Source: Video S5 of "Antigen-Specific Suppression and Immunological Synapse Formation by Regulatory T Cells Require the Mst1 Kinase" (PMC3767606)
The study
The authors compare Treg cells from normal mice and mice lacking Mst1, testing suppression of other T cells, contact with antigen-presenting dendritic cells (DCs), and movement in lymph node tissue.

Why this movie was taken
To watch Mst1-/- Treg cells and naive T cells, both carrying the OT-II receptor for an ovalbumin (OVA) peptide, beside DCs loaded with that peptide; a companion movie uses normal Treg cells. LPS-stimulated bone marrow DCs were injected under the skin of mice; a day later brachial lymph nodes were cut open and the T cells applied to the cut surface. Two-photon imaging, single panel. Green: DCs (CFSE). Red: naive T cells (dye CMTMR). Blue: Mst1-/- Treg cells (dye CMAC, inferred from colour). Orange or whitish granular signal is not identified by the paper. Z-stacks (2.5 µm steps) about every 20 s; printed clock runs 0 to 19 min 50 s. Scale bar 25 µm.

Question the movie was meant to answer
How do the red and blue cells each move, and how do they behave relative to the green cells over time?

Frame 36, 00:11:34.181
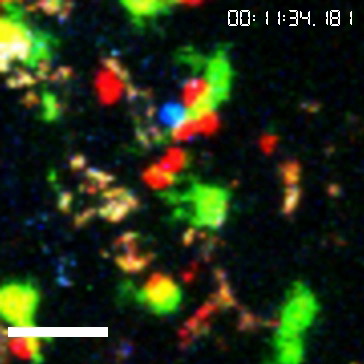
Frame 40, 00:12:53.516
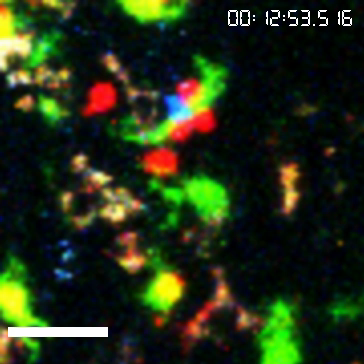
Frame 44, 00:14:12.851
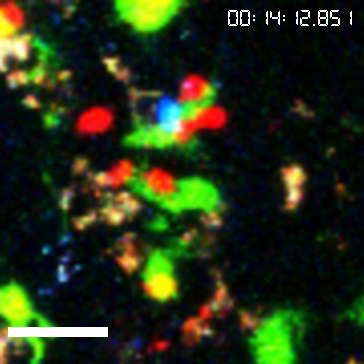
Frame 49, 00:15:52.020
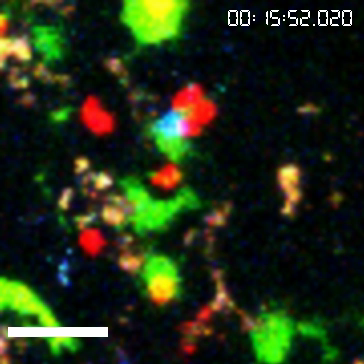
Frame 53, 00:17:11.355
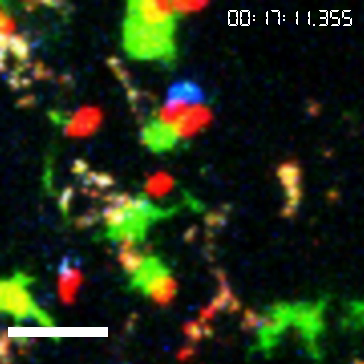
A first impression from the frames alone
Central DC appears to move its mass through the T cell cluster to the other side. Seen: at 9:55 most CFSE lies on the cluster's far side from the granular strand, with a band between two naive cells. From 11:54 a process appears on the opposite side and thickens while the original end shrinks. By 15:52 almost all visible CFSE is on the new side, and the band is nearly gone. Inference: the notes describe a process being extended and withdrawn, but it may have been the leading end of a DC translocating past its T cells. The brief shielding at 15:52 and the later loss of CMAC-cell contact could then come from DC movement, not from anything the Treg cell did. A second DC rising into depth as the first leaves is the main alternative.

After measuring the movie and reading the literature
Dendritic cell crawls past its attached T cells
In this lymph-node slice one dendritic cell slides its body past the T cells stuck to it within about six minutes; that movement brings it over a neighbouring regulatory T cell, but the regulatory T cell later crawls away by itself.

What could not be tested comes first: with a projected movie and no nucleus, crossing by one cell is inferred, and it is one event.

A dendritic cell (DC) holds two or three red naive T cells and one blue Mst1-/- Treg. The first reader saw its green mass change sides. It does. Between frames 35 and 52 (11:14-16:51) mean CFSE position slides from 9.8 µm on the upper-right side to 5.1 µm on the lower-left. A thin process comes out first, the bulk follows between the red cells, and a fine tail is left. Granular tissue nearby is still.

One crawling cell explains this best. If two fixed DCs swapped brightness, the middle frames would be mixtures of first and last. They are not: the misfit is 0.42-0.62, against 0.11-0.17 for 10 of 12 steps of a synthetic swap and up to 0.64 for another DC seen crawling. Against it, summed CFSE falls to about a third by f53 before partly recovering, so part of the cell probably turns or leaves in depth. The DC is not leaving for good; it had extended up-right earlier and shifts right again at the end. All three interior DCs tracked change sides of a red neighbour, though only this one goes through a cluster. One DC in Video S6 passes a Treg and returns; in S4 none of two clearly does.

For the Treg, the reader's inference splits. From f36 to f48 the DC moves about 12 µm onto a blue cell that moves 3.6 µm, so growing overlap is the DC's doing. Later the blue cell supplies 78% or more of the separation in 18 of 18 settings, passing round the red cells. Direct loss of contact through DC movement is contradicted; whether DC arrival prompted departure is untested.

The source prints this episode as Fig 5D, about f41-f59, as unstable Mst1-/- contact, without mentioning DC movement. The panel leaves out earlier minutes at the cluster. Contact in projection is robust for about 8 min before departure, 21-26 of 26 frames depending on threshold, but uncertain before that, 6-21 of 25. One cell does not challenge the pooled velocities of Fig 5A.

DC protrusion and migration in nodes is known (PMC3556784), as are stable OT-II conjugates (PMC6682365). I score this as a new case of known DC motility, of modest interest as a caution about one printed example.

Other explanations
1. Two DCs trading places in depth: about 0.1. For: CFSE sum and area fall. Against: static crossfade fails by a wide margin, the far end recedes while bright, a tail stays attached. Two touching, both moving DCs are not excluded.
2. Process extended and withdrawn without body transfer: under 0.05; no CFSE bulk remains on the upper side at f52.
3. Drift or rotation of the cluster: about 0.05. Granules are still. Against me: the red centroid wanders up to about 3.5 µm and its area falls 1646 -> 1000 px (f36-f56), so T cells do rearrange; this is much less than the DC's 12-15 µm.
4. T cells pulling or squeezing the DC: untested.
5. CMAC bleed into green: weak; the lone blue cell is dim grey in green, f56-f60.

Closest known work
Nearest opened: PMC3556784 (passages): DCs extend protrusions and migrate along node stroma, squeezing between collagen fibres. Same movement; the passages read do not treat attached T cells.
PMC6682365 (passages): LPS-matured OVA-peptide BMDCs with OT-II cells in nodes, stable conjugates of 20 min or more. Same cells; no DC body passing its T cells in the passages read.
PMC3767606 (source, opened): same event in Fig 5D, read as Treg detachment.
PMC4865483 (passages): review noting rapid protrusion and retraction of DC dendrites, and limits of slices.
PMC8366227 (passages): DC synapse; no match.
PMC4629691 (opening only): T cell motility and DC contact.
Early two-photon papers on dynamic DCs are recalled, not found or tested. Left as new: only the re-reading of this one printed example, separating DC-driven from Treg-driven contact change.

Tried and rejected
Granule drift: strand-top and Y-strand regions gave jumps (to 34 px and about 3 px), probably moving cells or noise, and were set aside for the column. Area at threshold 90 before f23 merges two DCs. DC-minus-red vectors for the central cell jump when red lobes split, so tissue-axis positions were used. Middle-DC rows after f55 pick other objects. The continuity minimum of 150 is set by the threshold itself. My first claim that the blue cell sat 0-2.8 µm from the DC throughout is threshold-dependent: up to 4.4 µm before f26 at threshold 200. Searches cover titles and abstracts only and found no exact match.

